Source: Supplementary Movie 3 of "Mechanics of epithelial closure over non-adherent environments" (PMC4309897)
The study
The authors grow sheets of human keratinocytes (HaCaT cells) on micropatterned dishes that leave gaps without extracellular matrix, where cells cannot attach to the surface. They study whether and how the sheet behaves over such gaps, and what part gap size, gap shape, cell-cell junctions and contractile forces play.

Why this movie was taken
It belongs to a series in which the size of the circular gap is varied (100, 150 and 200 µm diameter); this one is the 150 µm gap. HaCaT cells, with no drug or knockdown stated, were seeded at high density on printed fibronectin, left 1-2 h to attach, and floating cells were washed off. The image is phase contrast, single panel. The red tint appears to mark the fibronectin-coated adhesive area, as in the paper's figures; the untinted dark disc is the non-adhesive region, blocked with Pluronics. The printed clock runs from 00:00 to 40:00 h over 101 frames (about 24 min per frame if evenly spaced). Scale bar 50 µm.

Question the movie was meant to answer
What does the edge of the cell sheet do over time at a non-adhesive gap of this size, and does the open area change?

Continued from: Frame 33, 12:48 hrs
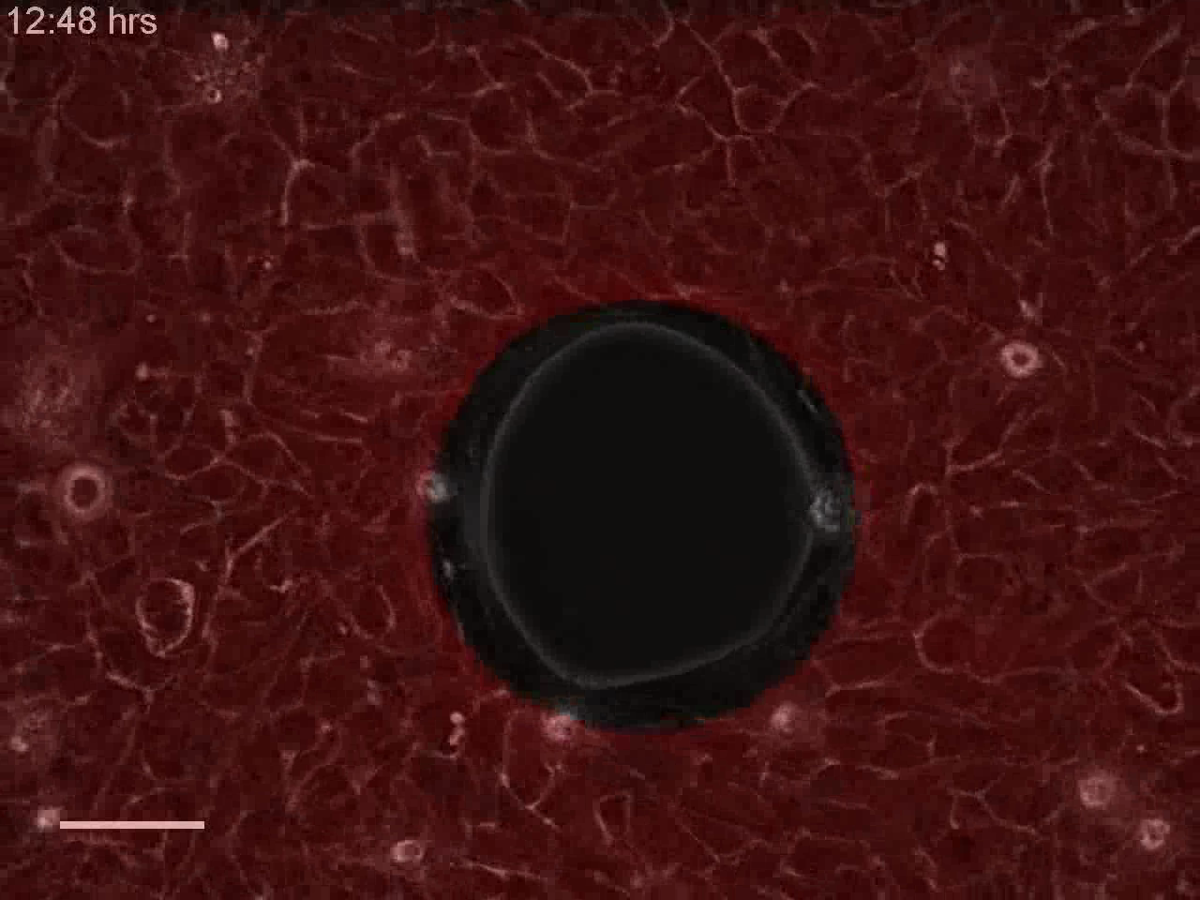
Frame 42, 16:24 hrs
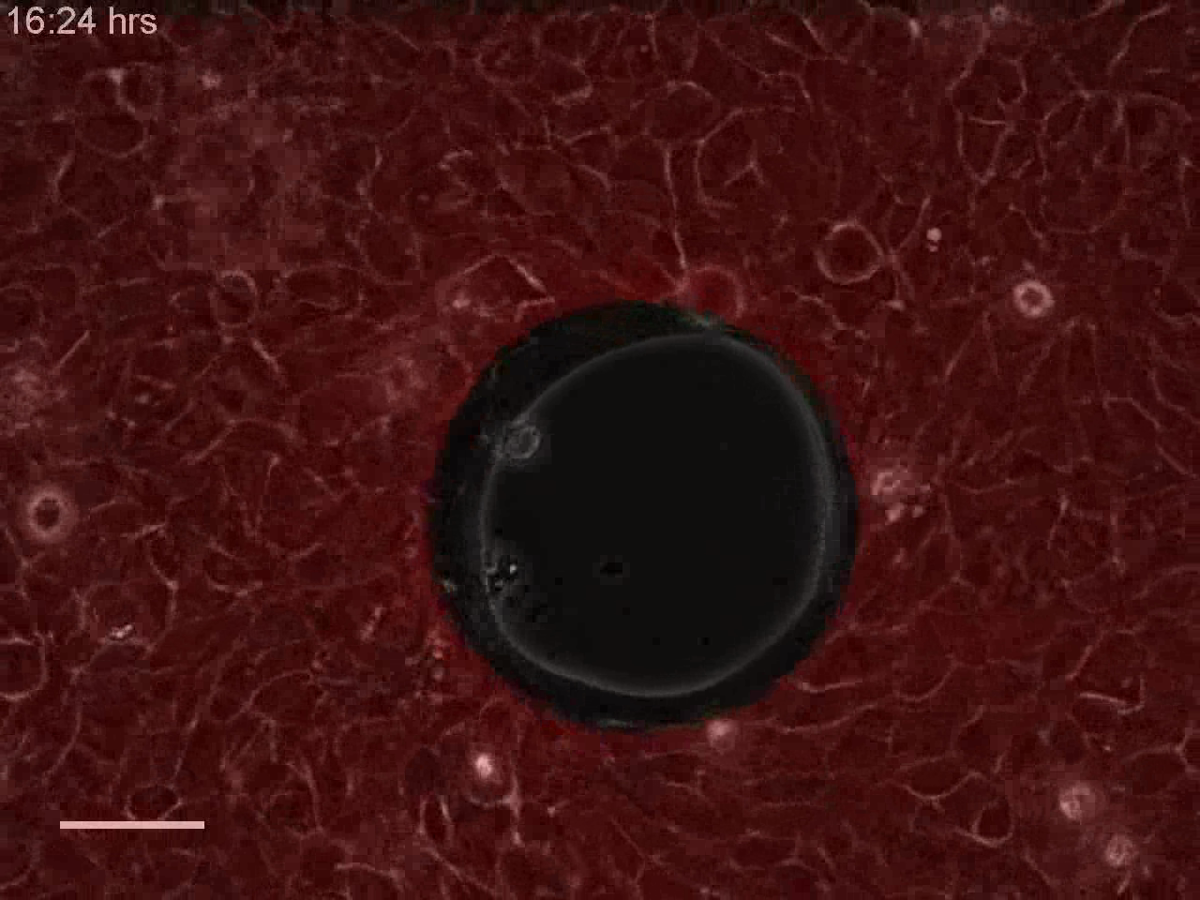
The suspended margin loses ground and then wins part of it back, ending slightly more open than before. The right and upper-right edges retreat first, so that about three-quarters of the disc is uncovered at 14:48; the top and upper left then advance, by roughly 6-8 µm, and bring the opening to about 70% by 16:24. The bottom has meanwhile given back about 5 µm. The right and lower-left corners round off by 14:24, consistent with rim tension smoothing bends, but a straighter upper-left stretch develops later, so the pull remains uneven.

A rounded cell at the left boundary travels about 30 µm across the margin to its free edge, while the right granular body briefly overhangs the opening, then retreats onto the fibronectin by 16:24. Both may ride on moving cells, which would fit a drift that feeds the left side and drains the right, though loosely attached bodies could also move by themselves.

At the lower left, granular fragments blur the edge by 16:00. By 16:24 the edge line is continuous again, with a granular cluster still stuck to it. A margin cell may be dying while its neighbours maintain tension, though drifting debris could look similar.

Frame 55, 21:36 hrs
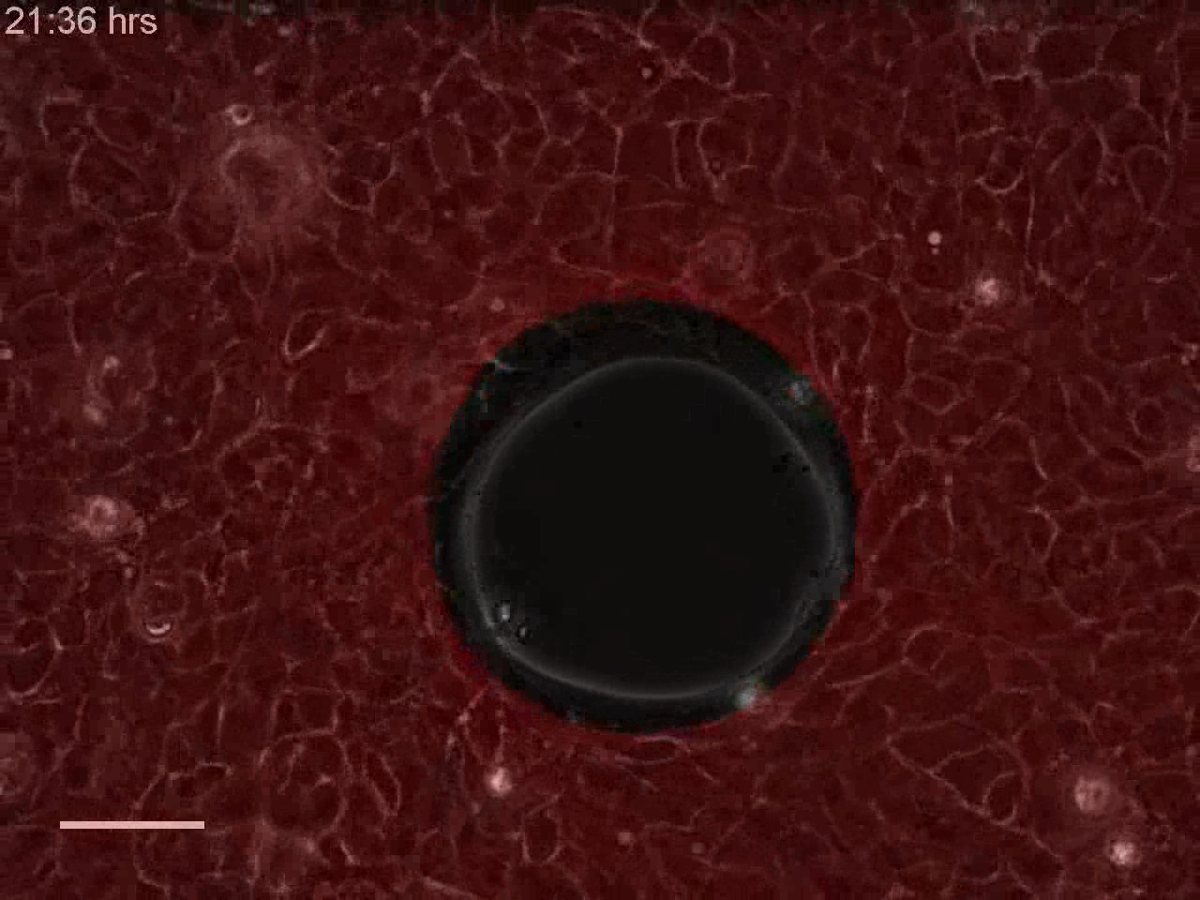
The suspended margin surges inward and then relaxes, so five hours of activity bring almost no net closure. By 18:00 the margin has left about three-fifths of the disc open, its free edge polygonal with a blunt upper-left corner. By 20:00 the edge has rounded again, and as the left and lower right lose ground the opening returns to about two-thirds by 21:36. The top and upper right keep gains of roughly 6 and 11 µm. Rim tension probably smooths the corners, while the pull of anchored cells behind resists further advance, though neither force is measured here.

The rounded cell at the upper-left edge probably breaks loose: at 18:48 a similar body hangs over the opening clear of the rim, about 40 µm from its place 24 minutes earlier, and by 19:12 it rests on the upper-right edge. Such bodies can therefore move without the sheet, which weakens my use of them to infer a shared drift. One right of the gap also travels about 100 µm outward, far more than its neighbours.

At the lower right, a bright-bordered dark swelling or hole opens beside the fibronectin boundary by 21:12 and is closing at 21:36, as the margin there retreats by about 3 µm.

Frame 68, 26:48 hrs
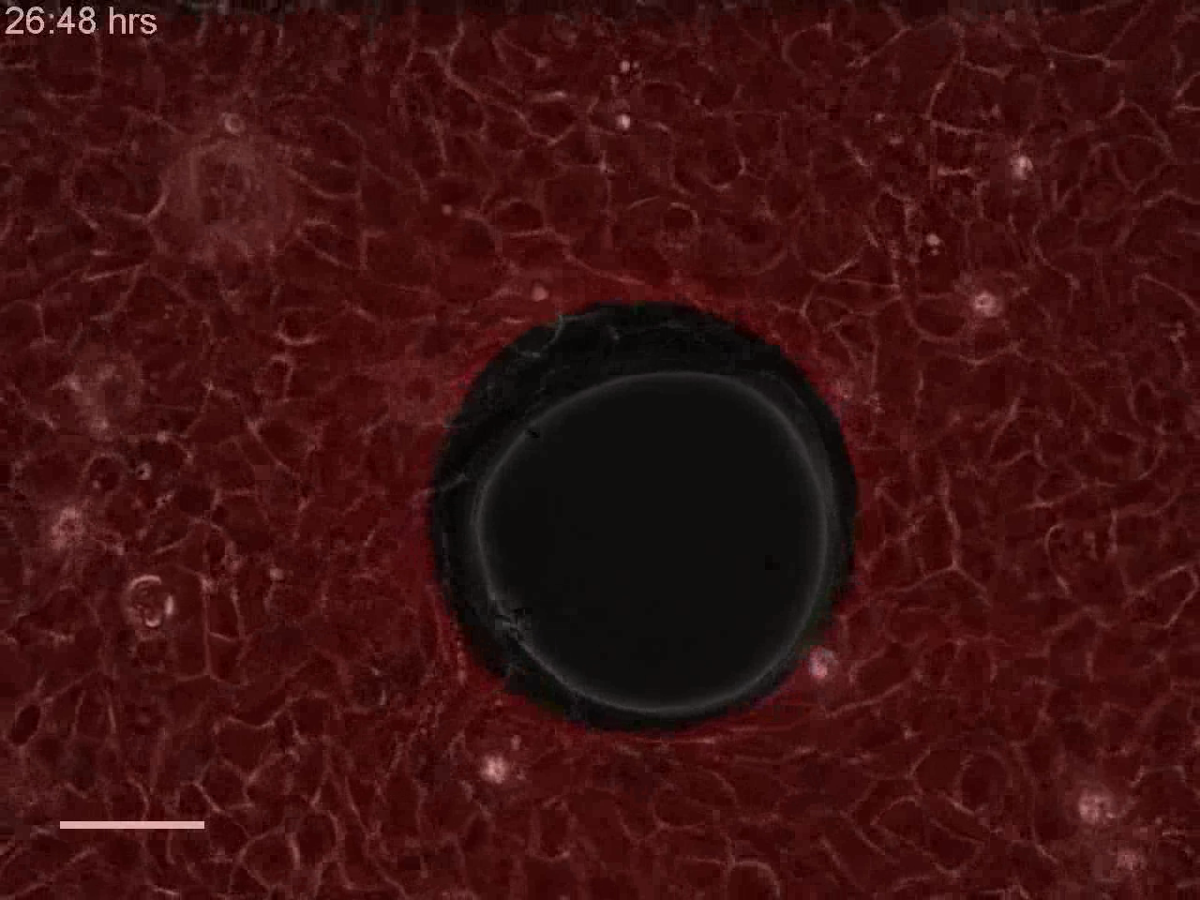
The suspended margin is still exchanging ground around the gap, now shifting the opening toward the bottom rather than shrinking it. After a slow inward creep on most sides, the uncovered area falls from about 69% at 22:00 to 62% at 24:00, then climbs back to about two-thirds. The top edge ends about 6 µm further in, while the bottom ends about 5 µm further out. The upper-left margin is about 20-25 µm wide, and faint cell borders cross it, suggesting that joined cells span the Pluronics rather than thin protrusions alone.

The reversal follows a brief event. At 24:00 a ring-shaped structure about 20 µm across interrupts the lower-left edge beside granular bodies; at 24:24 two smaller scalloped lumps take its place, and by 24:48 they have gone and the edge there lies about 5-6 µm further back. A swelling, dying cell or a small hole opening in the stretched sheet could explain it, and the swelling at the upper left at 10:00 was also followed by a local retreat. Either could relax the margin until neighbours restored a tense rim.

Meanwhile, the lower-right granular body moves roughly 28 µm along the rim onto fibronectin, mostly between 24:00 and 25:12, perhaps carried by moving cells.

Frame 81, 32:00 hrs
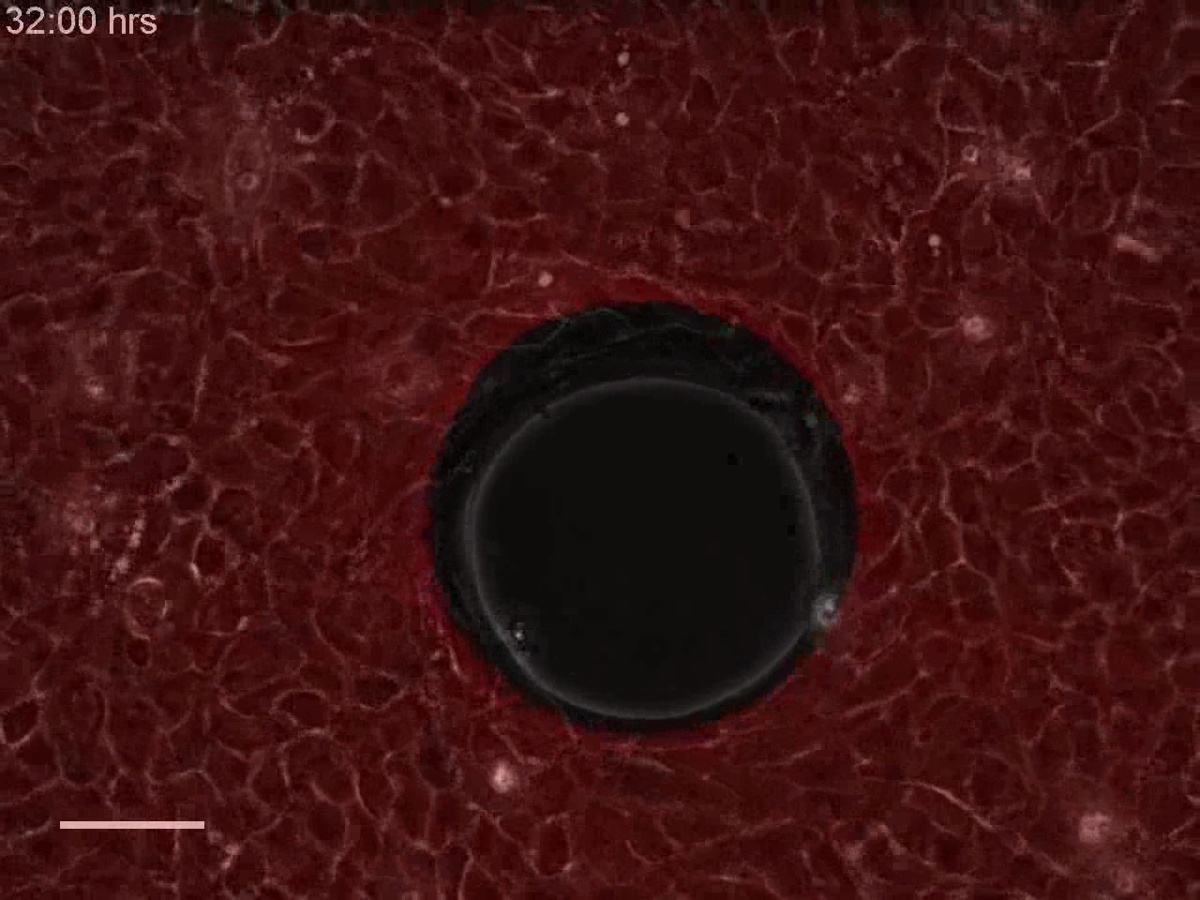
The suspended margin is still shifting around the gap without closing it, probably in balance between rim tension and the pull of anchored cells behind. The opening has moved slightly downward and to the left. The right and upper-right edges end about 4-5 µm further in and the top barely moves, while the bottom, lower left and left give back roughly 2-4 µm, so about two-thirds of the disc stays open. The straight upper-left stretch rounds off, as before when edge tension smoothed bends. Most of the right-hand gain comes after 31:12, when the upper-right margin widens and becomes textured, perhaps as cells enter or thicken there.

At the top, long, thin cell borders become clear over the Pluronics by 30:24, running roughly parallel to the edge. This strengthens the case for joined cells spanning the gap, and fits cells stretched along a tense rim, though actin is unlabelled.

The lower-right granular body moves back over the margin and about 20 µm upward along the rim, so its return to fibronectin was temporary.

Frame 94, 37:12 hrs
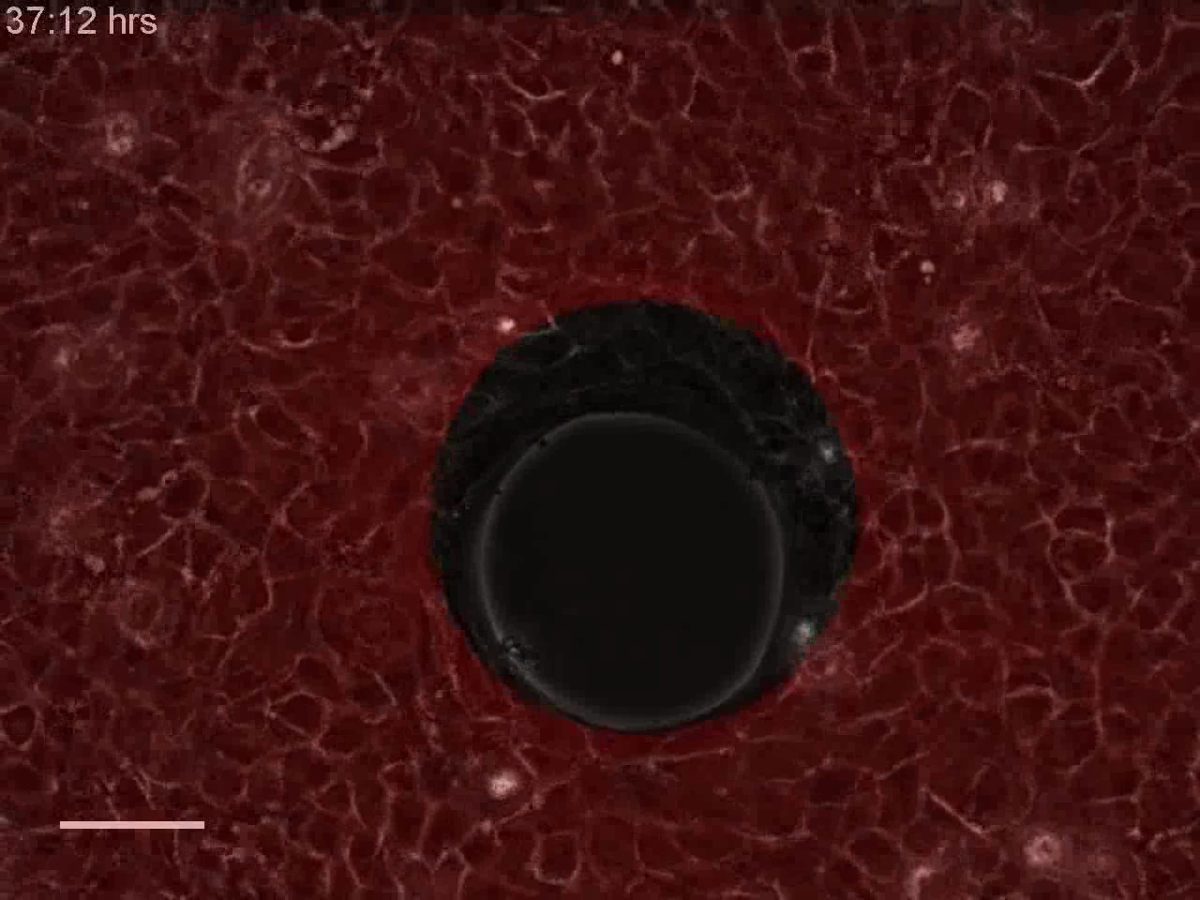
The suspended sheet now makes a lasting net gain, leaving only about half of the disc open. The upper-right edge advances most, by about 18 µm; the top advances steadily, by about 12 µm in all, and the right by a similar distance, mostly between 32:48 and 34:24, before stalling. The left gains about 5 µm, while the bottom slips back almost to the fibronectin boundary. My earlier picture of a balance without closure was therefore too static.

A bright body on the fibronectin at the upper right crosses the boundary by about 33:36-34:00 and moves into the widening margin. It may be riding on cells moving over the Pluronics, which would fit supply from anchored cells behind, though loose bodies are uncertain tracers. The clearer cell borders there also fit a multicellular sheet.

The upper-right edge straightens during the fast advance and rounds again afterward, so rim tension probably smooths what this local supply pushes forward. The weak lower side may simply receive fewer cells, or its anchored neighbours may pull outward harder.

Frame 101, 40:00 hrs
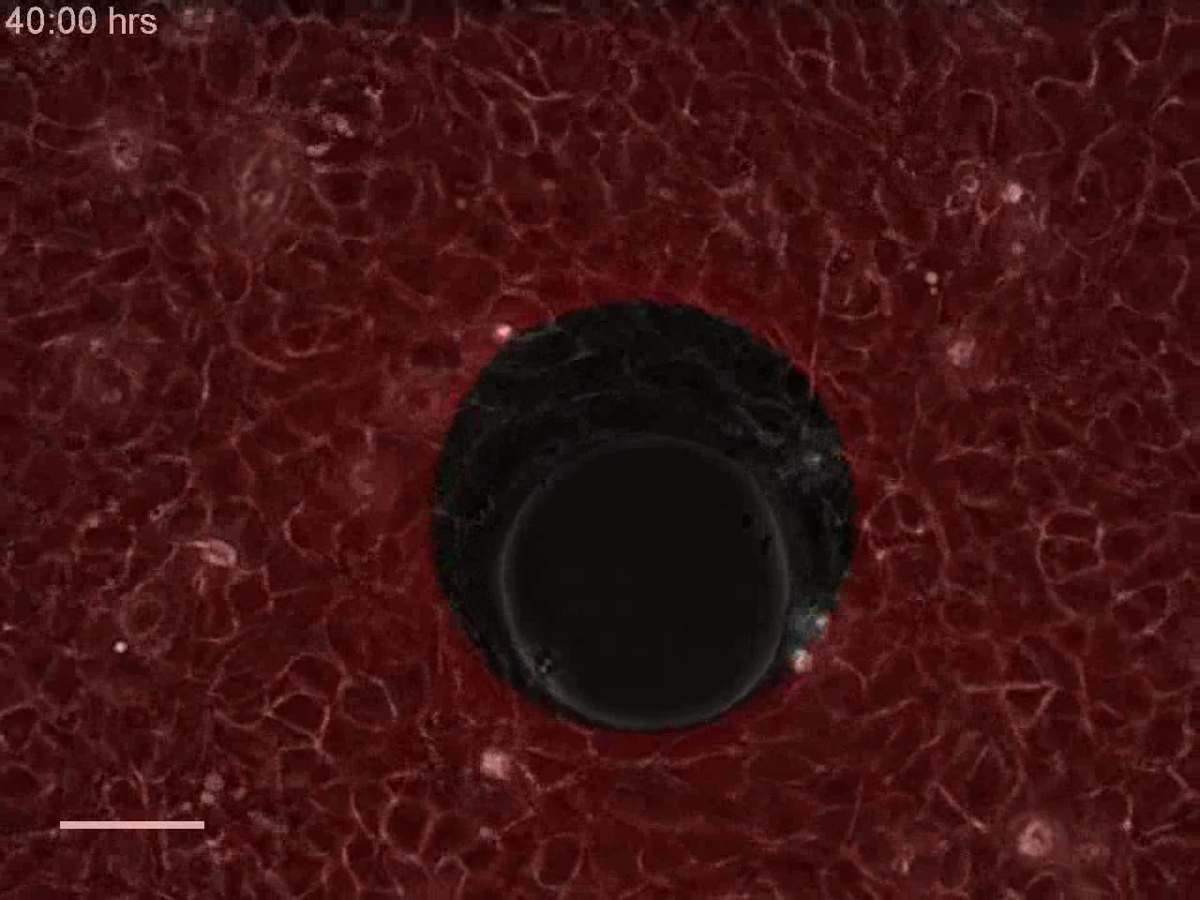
The suspended sheet keeps closing the gap, and by 40 hours slightly less than half of the disc remains open. The upper-left edge moves inward most, by about 13 µm, the left by about 8-10 µm and the top by about 7 µm, mostly before 39:12, and then all stall. The right edge gives back about 4 µm by 38:00 and regains it, while the bottom stays almost at the fibronectin boundary. The edge stays smooth and becomes almost perfectly circular despite this lopsided supply, consistent with rim tension evening it out.

The top margin is now about 45 µm deep and crossed by curved cell borders, the strongest evidence here that joined cells span the Pluronics, held through their junctions to anchored neighbours. A granular body on the lower-left edge moves about 10 µm with it, so the margin probably carries it.

On the fibronectin left of the gap, a diffuse patch condenses into a bright, curved body by 39:36, perhaps a dying cell being extruded, while the surrounding sheet stays continuous. Forty hours show partial closure; whether it would finish is unknown.

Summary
Keratinocytes anchored to fibronectin extend a joined sheet over a surface that should give their front cells no grip. Until about 04:00, rounded cells settle into the sheet and overhanging cells shrink back to the rim, probably drawn by cell contacts and cortical tension. A continuous margin becomes clear between 06:48 and 09:12, covering about a quarter of the disc by 09:12. From about 12:48 to 32:00 it gains and loses ground, the opening ranging between about three-quarters (14:48) and three-fifths (18:00) of the disc and ending at two-thirds. Corners repeatedly round off, as expected if the rim is contractile. After 32:00 the upper right, top and right advance, then the upper left and left, leaving about half open by 37:12 and 46% at 40:00. Cell borders over the Pluronics indicate a multicellular sheet. My working model is rim tension and cells supplied from behind, opposed by the pull of anchored neighbours. Forces and actin are not shown here, and a top view cannot prove the sheet is suspended. In companion movies of smaller or partly closed gaps, a laser cut makes the free edge spring back within seconds and blebbistatin reopens the gap, so tension does act there; other keratinocyte sheets lifted off their substrate also contract (PMC3203941).

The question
The sheet edge does advance over the 150 µm non-adhesive gap, and the open area falls to slightly less than half, but closure is incomplete at 40:00. The movie answers clearly what the edge does, and only partly whether such a gap can close. At 02:00 the edge follows the fibronectin boundary; at 08:00 a narrow margin covers roughly a tenth of the disc; at 16:24 about 70% remains open. At 40:00 the opening is about 100 µm across, with the top margin about 45 µm deep and the bottom almost at the boundary. Advance is slow, reversible and uneven. The companion 100 µm gap is essentially closed by 16:36 and the 200 µm gap is almost fully open at 48:00, so this gap behaves as an intermediate case, though with one gap shown per size. The movie cannot separate rim contraction from other forces.

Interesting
The opening stays rounded while its centre moves about 23 µm toward the bottom, with almost all late gain at the top and sides. Rim tension may set its shape while uneven cell supply sets its position. The pattern is clear, and the companion 100 µm gap also closes off-centre; the cause is a guess. Live actin and myosin reporters, cell tracking and local laser cuts of the rim could test it, with replicates to see whether the weak side varies.

Closure stalls for about 20 hours, then resumes. Crowding, stronger junctions or matrix secreted onto the Pluronics could release it. I am confident of the timing, not the cause. A companion 100 µm gap closes with division blocked by thymidine, so division is not needed at that size, but whether it matters for restarting a stalled 150 µm gap is open. Blocking proliferation here, imaging deposited fibronectin and viewing the margin from the side would separate these.

Three times, at 10:00, 21:12 and 24:00, a dark, bright-bordered swelling or hole appears within the margin, and the edge there falls back by roughly 4-8 µm, mostly within an hour, before becoming smooth again. Small tears or swelling, dying cells may relax the sheet before neighbours restore it, and repeated setbacks could help explain the stall. The sequence is visible; the nature of the structures is not, since a hole and a rounded cell look alike here. Death and membrane reporters, or killing single margin cells, could test it.

